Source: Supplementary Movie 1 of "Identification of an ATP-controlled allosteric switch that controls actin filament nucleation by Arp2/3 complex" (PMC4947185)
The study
The authors ask how Arp2/3 complex, which nucleates branched actin filaments, is controlled. They combine biochemistry on purified yeast complexes with live imaging of fission yeast (Schizosaccharomyces pombe), testing among other things what the C-terminal tail of the Arp3 subunit does.

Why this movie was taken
It is the wild-type control for a companion movie of cells whose Arp3 lacks the C-terminal tail. Living S. pombe cells with normal Arp2/3 complex express Fim1-GFP (white on black), an actin crosslinking protein that binds filaments in actin patches, the cortical actin networks required for plasma membrane invagination during endocytosis. Single panel, spinning-disc confocal, cells immobilised on a gelatin pad at 30 °C, no drug treatment described. One frame every 0.5 s, 240 frames, 120 s in total. No clock or scale bar is printed; the methods equate 2 pixels with about 0.2 µm, but it is unsure whether this applies to this file. The focal plane is not stated for the movie.

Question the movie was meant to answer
How do Fim1-GFP patches behave over time in wild-type cells, in lifetime, intensity and position?

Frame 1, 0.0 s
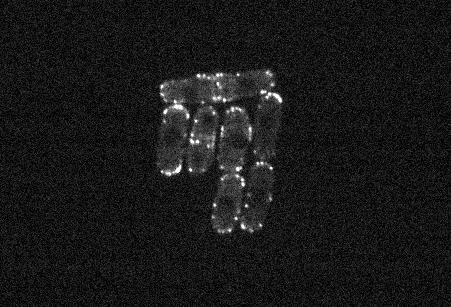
These fission yeast cells are taking up plasma membrane by endocytosis, and each cortical spot of Fim1-GFP reports a small actin network helping to do it. From other work, clathrin and adaptor proteins first mark a site, then nucleation-promoting factors such as Wsp1 switch on Arp2/3 complex, which grows branched filaments off existing ones. Fimbrin crosslinks these filaments into a stiff meshwork that can push or pull the membrane inward against high turgor. In wild-type cells imaged elsewhere, Fim1 builds up at the cortex over about 5 s, then the patch moves inward as it disassembles (PMC7707826). Fim1 therefore reports Arp2/3 output indirectly, and this wild type sets the baseline of lifetime, intensity and motion for judging loss of the Arp3 tail.

In this frame the patches follow polarity. One cell has dense clusters at both tips, fitting bipolar growth, while another concentrates them at one tip. The longest cell carries patches across its middle as well as its ends, probably marking division; a shorter neighbour also has a medial cluster. Brightness varies between patches, as expected if they are at different stages, though overlap contributes at crowded tips. A dim cytoplasmic haze is probably unbound Fim1. The mostly peripheral patches suggest a near-medial plane. Turnover cannot be judged yet.

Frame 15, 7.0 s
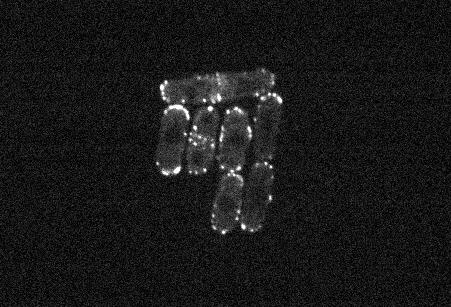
Individual actin patches are turning over within seconds, while the zones where the cells build them stay put. In the long cell, the row of patches on one side of the division site holds for about 4 s and has mostly faded by 7 s, while patches brighten on the opposite side. The lower-right cell loses a patch on the side facing its neighbour within about 3 s, fading where it stands, probably through filament severing and Fim1 release, though it could have left the focal plane. Its lateral patch brightens over the same seconds. At the upper tip of the short cell with the medial cluster, a patch that starts dim reaches full strength by about 4 s, fitting Arp2/3-driven assembly.

In that short cell, two bright medial patches give way to a band of smaller ones across its width. Dark, probably nuclear, areas on either side suggest it too is dividing. The leftmost cell's tips stay bright, probably because overlapping patches replace one another. Seven seconds is too short for complete lifetimes.

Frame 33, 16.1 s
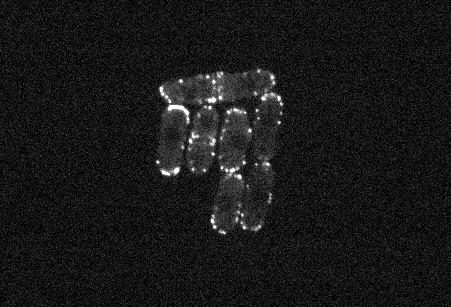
Over these 9 s the cells keep building and dismantling endocytic actin, each site on its own schedule, and some sites stay occupied longer than one quick cycle. The short dividing cell's upper-tip patch, dim at 0 s, is still bright at 16 s, with a second patch forming beside it from about 14 s. Either one network lasts more than 15 s or a successor fires at the same spot. In the cell to its right, the bright lateral cluster dwindles to one small spot, probably as cofilin severs filaments and Fim1 is released. The upper-right cell gains separate patches along its sides, so Arp2/3-driven assembly is starting at fresh sites.

In the short dividing cell, the line of patches across the middle thins, leaving the strongest Fim1 at both edges of the division plane. By about 14 s a dark seam separates two faint rows there, probably a septum with a membrane on each side. The thinning then fits local patch turnover rather than ring constriction. The leftmost cell's caps remain too crowded to resolve single lifetimes.

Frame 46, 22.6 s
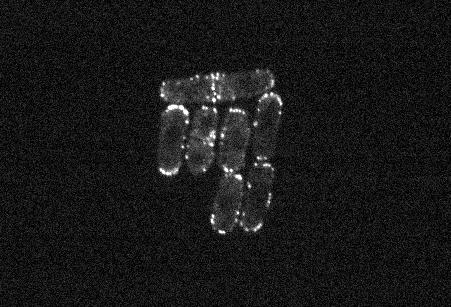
The cells keep restarting endocytic actin assembly at polarised zones, but neighbouring sites within a zone are not synchronised. In the short dividing cell, one edge of the division plane loses its two bright patches between about 17 and 19 s, while the opposite edge builds a tight cluster by 22.6 s. Fast Fim1 loss fits filament severing and debranching. One fading patch may shift slightly inward, as expected after vesicle release, but this is near the resolution limit.

Where the two rightmost cells meet end to end, one row of patches becomes two parallel rows by about 19 s and remains so. Each cell therefore probably assembles actin at its own membrane; they may be recently separated sisters, though simple contact is possible. In the lower-right cell, a faint patch on the side facing its neighbour brightens by about 18 s and persists. The long cell loses most of a row beside one tip while its medial patches line up across the division plane.

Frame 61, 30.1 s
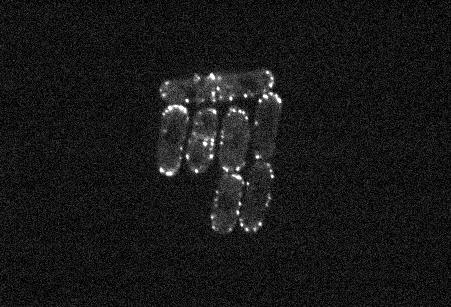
One endocytic network leaves the membrane before it is dismantled. In the lower-right cell, the patch facing its neighbour, bright since about 18 s, moves steadily inward from about 22 s, travelling roughly half a micrometre if the stated scale holds. It is gone by about 27 s, while a fainter spot stays at the cortex behind it. The continuous path and late movement fit a network travelling with its released vesicle as filaments are severed; the cortical spot is probably a new site firing.

Where this cell meets its upper neighbour, its row of patches fades between about 24 and 26 s, while one patch in the upper cell persists, so the two membranes seem to run separate actin cycles.

Both dividing cells keep Arp2/3-dependent assembly going at the division plane, but with different patches: the long cell's medial line becomes sparser, and the short cell's edge cluster resolves into a few bright spots. Each also builds new patches along its side, and the lower-middle cell shifts from tip to flanks, so polarity biases rather than restricts initiation.

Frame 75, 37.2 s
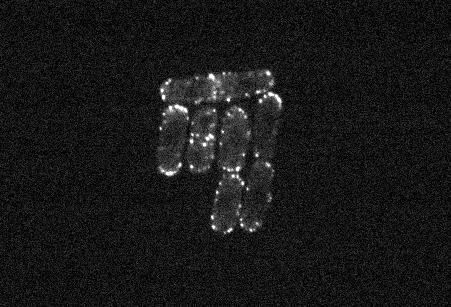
The short dividing cell now starts endocytic actin assembly across its whole division plane, after concentrating it at one edge. New patches appear at the previously dim edge by about 34.6 s and are bright by 36 s, so they reach strong Fim1 signal in only a few seconds. Meanwhile its patches along both sides fade by about 33 s. Wsp1-type activators and membrane cargo might be focused at the septum for now, though two flank patches simply ending their cycles would look similar. Near its upper tip, a patch leaves the bright tip arc from about 32 s, shifts toward the interior, peaks near 35 to 36 s and is fading by 37 s. This drift before loss fits a network moving in with its vesicle.

The long cell keeps a bright focus at one edge of its division plane throughout, probably through overlapping patches, while its medial line dims and one tip gains patches. The upper-right cell loses its mid-side patch by about 33 s yet strengthens its outer tip cap, so strong tip polarity persists despite turnover.

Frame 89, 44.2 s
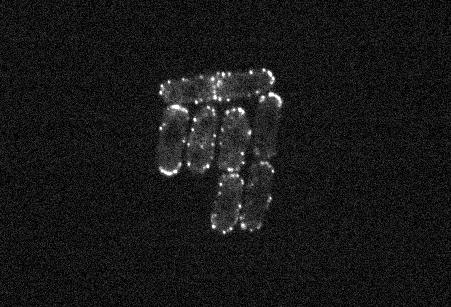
The short dividing cell dismantles most of its medial endocytic networks almost together, and part of the cohort moves away from the division plane as it fades. The patches are still bright at 38.2 s and clearly weaker by 39.7 s; the row below the plane shifts deeper into the lower half as it dims, and only small edge patches remain by 43 s. This fits inward travel with vesicles, then severing and Fim1 release. Discrete patches brighten along the upper flanks by about 41 s. Patches initiated within a few seconds of each other would end together, so no global signal is needed, and assembly at this septum comes in bursts.

In the lower-right cell, a patch facing its neighbour likewise leaves the cortex at about 42 s and is lost within 3 s.

The long cell holds its medial line, but the persistent focus at one edge dims by about 43 s as patches form along the adjacent side. The middle cell strengthens a side patch and its upper tip. The upper-right cell's inner-end patch weakens but lingers, while its outer cap stays bright.

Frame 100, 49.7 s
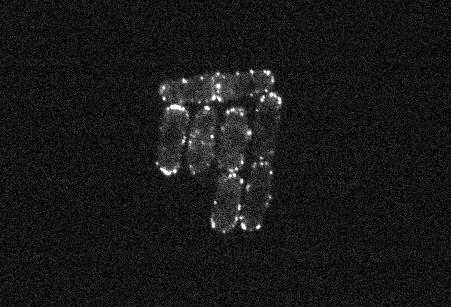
The short dividing cell restarts actin assembly at its middle after the interior of its division plane was nearly empty, though small patches stayed at the plane's two edges. A faint, thin line of Fim1 spans its width by about 46 s, and bright patches build at one edge by 48.7 s, as those at its lower tip fade and one at its upper tip strengthens. This supports bursts of initiation within a lasting division zone. The line lies just below the dark septum seam, so it is probably a row of small patches on the membrane of the lower half; in untreated cells only a little Fim1 joins the contractile ring (PMC6557641).

The long cell loses most patches flanking one edge of its division plane, while the opposite edge, dim at 43 s, is bright again by about 47 s.

The upper-right cell's continuous outer cap breaks into separate patches by 49.7 s, supporting the view that steady caps are overlapping short-lived networks. The lower-right cell builds a new patch facing its neighbour from about 46 s and strengthens its lower tip as a lateral patch dims. The middle cell's side patch stays bright throughout, either as one network or successive ones.

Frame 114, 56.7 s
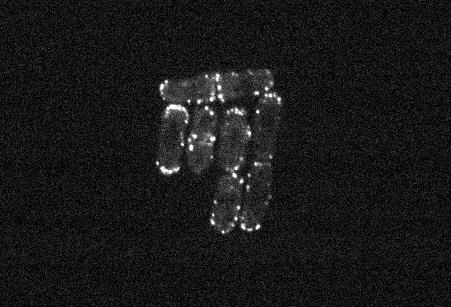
The short dividing cell rebuilds actin at both edges of its division plane while its lower tip loses its patches by about 55 s, so initiation again favours the middle. Patches sit just above and below the plane by 56.7 s, flanking a faint line of Fim1 across the width. The line lies beside the dark septum seam, which suggests weak patches along a septal membrane rather than a contractile ring, since a ring would be expected to have closed before the seam spans the cell.

The long cell also shifts sites: patches at its right tip weaken by about 53 s as new ones line the lower side near its division plane, which stays occupied.

In the lower-right cell, the patch facing its neighbour, built from about 46 s, peaks near 53 s and has clearly weakened by 56.7 s, roughly 7 s of assembly before its decline. By contrast, the middle cell's side patch has stayed bright for over 12 s, making successive or overlapping networks more likely there. In the upper-right cell, a flank patch that began faintly at about 47 s, away from its cap, brightens gradually and peaks near 55 s.

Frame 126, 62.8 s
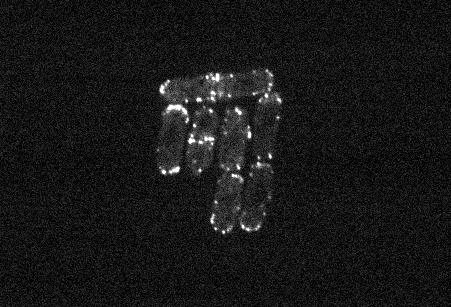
The short dividing cell now concentrates endocytic actin assembly along its division plane. Its edge patches just below the plane fade by about 60 s, while a row brightens across the full width, first on the upper side of the septum and then joined by the lower, and is nearly continuous by 61 to 63 s. Its beaded look and rapid brightening fit a new burst of Arp2/3-driven patches on the two septal membranes. The long cell does the reverse: its medial line breaks up from about 59 s and Fim1 remains strongest at the two edges, especially the upper one.

The upper-right cell's flank patch, which began at about 47 s, is nearly gone by 61 s, a visible lifetime of some 14 s, while a new patch brightens on the opposite flank from about 59 s. Its outer cap also thins as patches brighten at its inner end, so its bias toward one tip is not fixed. The middle cell's long-lived side signal now looks like two adjoining spots, supporting overlapping or successive networks. The lower-middle cell begins a fresh arc of patches at its upper end by about 62 s.

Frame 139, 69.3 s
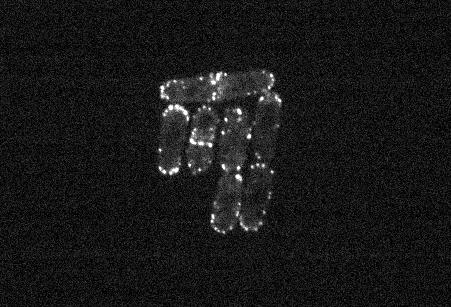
The short dividing cell hands its medial actin assembly from one side of the septum to the other. The row on the upper side, bright since about 57 s, breaks into weaker patches by 66 to 69 s, with haze and spots deeper in the upper half, while the row on the lower side sharpens into a bright line. Inward travel with released vesicles, followed by severing and Fim1 release, fits the fading upper row, but fresh patches starting above the plane could look similar. The bright line is probably a new row of Arp2/3-built patches on the lower half's membrane. Activity shifting between sides suggests that the two halves may run their bursts separately.

The long cell loses its lower-flank patches by about 66 s and starts a string along the opposite flank by 67 to 69 s, while both division-plane edges stay occupied. The leftmost cell's upper cap resolves into beads, supporting overlapping short-lived networks there too. The lower-middle cell's arc shrinks to one bright focus as patches appear facing its neighbour.

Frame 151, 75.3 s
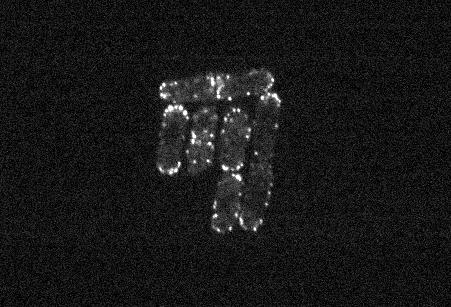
The short dividing cell thins its bright medial line within a few seconds. The line breaks into beads by 70 to 72 s, loses much of its middle by 73 to 74 s, and leaves mainly edge patches, with a cluster strengthening at one edge by 75 s. Such fast, piecemeal loss is what a row of separate endocytic patches should show as their filaments are severed. Two flank patches assemble in the lower half by about 72 s and remain, while those at its lower tip fade.

The middle cell moves its strongest assembly to its lower tip, where an arc brightens from about 72 s. Its long-lived side signal weakens into smaller spots, as successive networks should when replacement slows.

The lower-right cell loses its row facing its upper neighbour between about 72 and 75 s, while one patch in that neighbour persists, again suggesting separate actin cycles. The long cell keeps rows beside its division plane and adds two lower-flank patches by 72 s.

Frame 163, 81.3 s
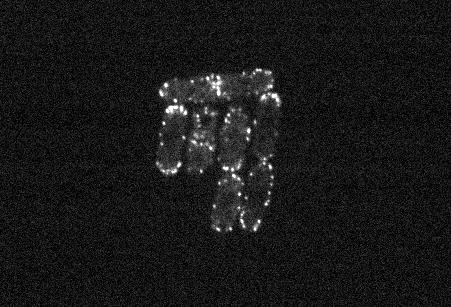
The lower-right cell restarts endocytic actin assembly where it meets its upper neighbour, only a few seconds after its row there was dismantled. Faint patches appear at the junction by about 77 to 78 s and form a cluster by 79 s; others then line the cell's inner side, so by 81 s patches trace much of its outline. This resembles the bursts at the dividing cell's middle, probably because sites that start together also end together. The neighbour's lone persistent patch fades by about 79 s. Some junction patches could belong to either cell.

The short dividing cell again builds two rows across its division plane by about 78 to 79 s. The upper row then blurs into haze while the lower stays beaded, repeating the earlier one-sided sequence and supporting separate timing in the two halves. Its lower-flank patches fade as new ones assemble near its upper tip, then along its upper flank.

The leftmost cell adds flank patches while keeping both caps, so initiation there is biased toward the tips but not confined to them.

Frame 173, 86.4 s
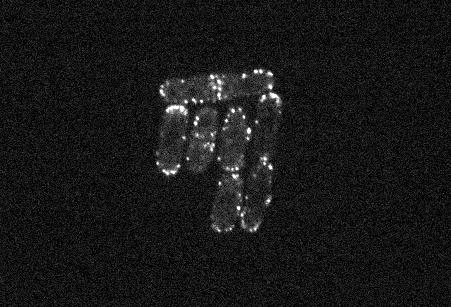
The lower-right cell dismantles much of the actin it had just built around its outline. The string of patches on its outer side is intact at 82 to 83 s, thins from about 84 s and leaves mainly one bright lateral spot by 86 s, while the cluster at its upper junction and the patches at its lower tip persist. Sites that fired within a few seconds of each other are probably reaching severing and Fim1 release together, as at the division plane of the short cell.

In that dividing cell, the lower medial row shrinks to a cluster at one edge by about 84 s. Its upper-tip patches, freshly strengthened at 82 to 83 s, are gone by 85 s, while flank patches below them persist or are replaced.

The long cell starts a row of patches along its lower flank from about 83 s, bright within 2 s, and resolves two rows at its division plane. These could flank a septum, each half supplying its own membrane. The leftmost cell loses most flank patches but keeps both caps, so its tip bias endures.

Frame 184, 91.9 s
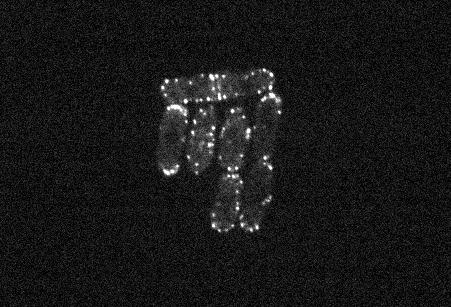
The short dividing cell shifts endocytic actin assembly from its division plane to its flanks. The faint medial line and the tight cluster at one edge lose definition from about 89 s, as new patches appear along that side, on the opposite flank and near both tips, so by 92 s separate spots trace much of its outline. Medial bursts therefore give way to scattered initiation, even though the dark septum seam shows the cell is already partitioned. Its upper-flank pair merges into one bright spot by about 87 s, and that spot is still strong at 92 s, so not every site turns over quickly.

The long cell extends its lower-flank row toward the division plane, from three or four patches to about six by 90 s, while keeping its medial rows. Neighbouring sites probably start at staggered times.

The lower-right cell's lateral spot stretches inward and, by 92 s, a separate spot lies roughly half a micrometre deeper while a weaker one stays at the cortex. This probably is a network leaving with its vesicle, though a second site firing is possible. The leftmost cell loses its last clear flank patch by about 89 s, while both caps persist.

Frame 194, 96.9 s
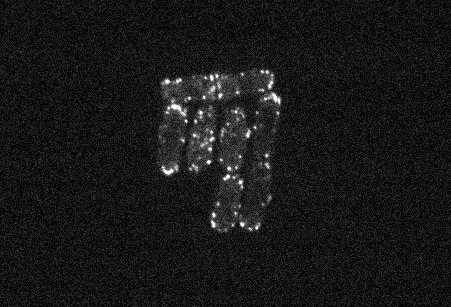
The long cell takes apart the lower-flank row it built from about 83 s. Its patches are still distinct at 93 s, thin out from about 94 s, and only a few remain by 97 s. That gives the row a span of 10 to 14 s, which fits staggered starts of networks that each last about ten seconds or a little more. Its two medial rows also lose their crisp lines and break into scattered spots and haze, probably through severing, Fim1 release and some inward movement, while a short row strengthens at one corner of its left tip.

The lower-middle cell dismantles the row facing its neighbour by about 94 s, just as an arc assembles at its upper end, so initiation swings back toward that end.

The short dividing cell gains many internal spots from about 94 s as its flank row loses definition. These could be internalised patches or new ones on its curved surface. A bright patch also assembles near its lower tip. In the lower-right cell, the deeper lateral spot fades to near nothing by about 97 s as the cortical one weakens beside it, as expected if an internalised network is being dismantled, though two separate sites are not excluded.

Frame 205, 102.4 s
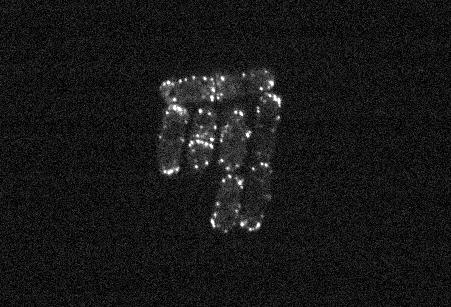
The short dividing cell restarts endocytic actin assembly at its division plane, so the scattered phase I described near 92 s was a pause rather than an end to medial bursts. Its internal spots give way to two beaded rows across the width by about 99 to 100 s, one on each side of the dark septum seam. The lower row then brightens into a nearly continuous line by 102 s, while the upper dims into separate spots and haze. This two-row sequence, with the lower row outlasting the upper, resembles those near 66 and 78 s. It supports a septum with membrane on both sides, each half probably timing its own Arp2/3 bursts.

The long cell builds evenly spaced patches along its upper flank from about 98 s, soon after losing its lower-flank row, and its medial signal sharpens again by 102 s. The lower-right cell starts another row at its upper junction by about 100 s. The leftmost cell keeps both caps, so its tip bias is unchanged.

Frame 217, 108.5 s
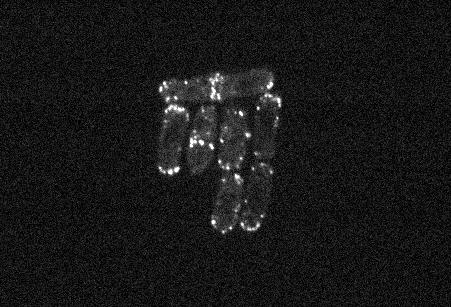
The long cell moves its endocytic actin assembly from its flank to its division plane. The upper-flank row, begun near 98 s, thins from about 105 s and is mostly gone by 108 s, a span of about ten seconds like the earlier lower-flank row. Meanwhile its medial patches brighten from about 105 s into a dense column, mainly on one side of its septum. Flank networks are probably being severed while Arp2/3 starts new ones beside the septum; redirected activators could explain the switch, but so could independent cycles.

The short dividing cell's bright medial line breaks into beads by about 104 to 105 s and leaves a few strong patches, each probably a separate or overlapping endocytic site on the lower septal membrane. Its patches near both tips fade by about 108 s, so the middle now holds most of its crosslinked actin.

The middle cell builds an arc at its lower tip from about 105 s as its long-lived side signal just begins to dim. The upper-right cell gains flank patches but keeps its cap, and the leftmost cell keeps both.

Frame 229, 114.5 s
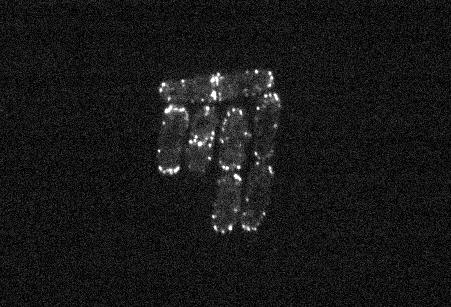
The middle cell now strengthens endocytic actin at its upper end while keeping networks at its lower tip, so it supplies both poles at once. Patches spread around the upper tip by about 111 s and extend down one flank as an evenly spaced string by 113 to 114 s. The spacing suggests separate Arp2/3-driven sites starting within a few seconds of each other. Its long-lived side patch, dimming since about 107 s, is clearly weaker but still visible at 114 s, probably because lost networks there are no longer fully replaced.

The long cell's dense medial column opens in the middle from about 111 s, leaving clusters at both edges, as new patches form near its right tip. Its division plane is again resupplied unevenly rather than emptied.

The short dividing cell keeps its medial patches but adds one at its upper tip and one on its lower flank by about 112 s, so initiation is spreading again. The leftmost cell fires brief flank patches, yet both caps persist.

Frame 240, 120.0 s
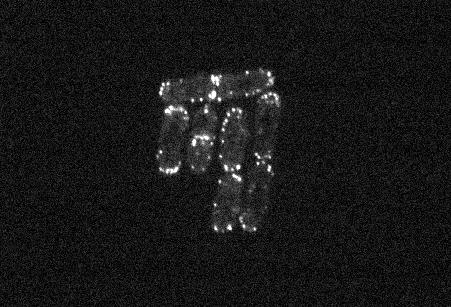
The short dividing cell again brings endocytic actin assembly into register at its division plane. Its loose medial cluster resolves into two rows by about 116 to 118 s. The row on the upper side of the septum becomes a nearly continuous bright line by 120 s, while spots below dim, leaving a cluster at one edge. Earlier the lower row usually lasted longer, so neither side is consistently favoured, which fits two septal membranes timing their own Arp2/3 bursts.

The middle cell keeps its flank string for over 5 s and extends it toward the lower end as its long-lived side patch finally fades by about 118 s. The upper-right cell loses flank patches but keeps its cap and gains patches at its inner end. The long cell forms a short lower-flank row by about 117 s while both division-plane edges persist.

Over two minutes, these wild-type cells maintain growth and division zones through short-lived networks. Well-separated patches stay visible for about 15 s at the median, half of them between 10 and 19 s, and many end their lives slightly deeper in the cell than they began, as expected of networks leaving with vesicles.

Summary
Fission yeast internalise plasma membrane by building small actin networks: Arp2/3 complex nucleates branches, Fim1 crosslinks them, and filament severing and Fim1 release presumably end each cycle. Here Fim1-GFP patches came and went within seconds, while the growth and division zones that build them lasted the full two minutes. The leftmost cell kept both tip caps from 0 to 120 s, with only brief flank patches. The upper-right cell kept its outer cap, which resolved into separate patches at 49.7 s, as expected of overlapping short-lived networks. The long cell occupied its division plane throughout and fired flank rows lasting about 10 to 14 s (83 to 97 s, 98 to 108 s). Both dividing cells showed a dark seam between two rows of patches, probably a septum with membrane on each side. The short one assembled medial patches in bursts, strongest near 36, 64 and 100 to 113 s, with a mostly cleared middle at 43 to 47 s and scattered assembly at 92 s. Neighbouring sites at times rose and fell nearly together.

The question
The movie largely answers this. For lifetime, 221 well-separated patches with visible start and end stayed detectable for a median of about 15 s, half of them between 10 and 19 s; successors at one spot could lengthen this, and the dimmest phases are missed. For example, a flank patch in the upper-right cell lasted from about 47 to 61 s. For intensity, Fim1 typically took about 7 s to peak and 5 to 6 s to fade, spending about 9.5 s above half its maximum. For position, patches held still at first, then often moved inward while fading: half of 160 edge patches ended more than about 0.1 µm deeper (if the stated scale holds), and only 4% ended as far outward. Clear single cases are in the lower-right cell (22 to 27 s, 42 to 44 s). This fits other work, where Fim1 patches move about 200 nm before the vesicle is thought to be released (PMC6908435). Any effect of losing the Arp3 tail needs the companion movie, matched for noise and scale.

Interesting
First, the short dividing cell fired medial patches in repeated bursts. Its medial signal fell to about a fifth of its peak and varied about twice as much, relative to its mean, as the long cell's. Sites may share activator or cargo supply, or may align by chance. I am moderately sure of the bursts and unsure of the cause. Imaging Wsp1 or Myo1 with Fim1 over many dividing cells, and comparing with randomised patch start times, would test this.

Second, the rows on either side of the septum brightened and faded separately, weakly related in the short cell (66 to 69, 78 to 81, 99 to 102 s) and tending to alternate in the long one. Each septal membrane may time its own endocytosis. I am moderately sure, because this is two cells in one plane and patches may move out of focus. Three-dimensional imaging with membrane and septum markers would test it.

Third, the middle cell's side signal persisted from about 36 to 118 s, at times resolving into adjoining spots. It could be a site of repeated endocytosis; I am fairly sure it was not one network. Clathrin and Fim1 imaging at higher resolution could count successive events.

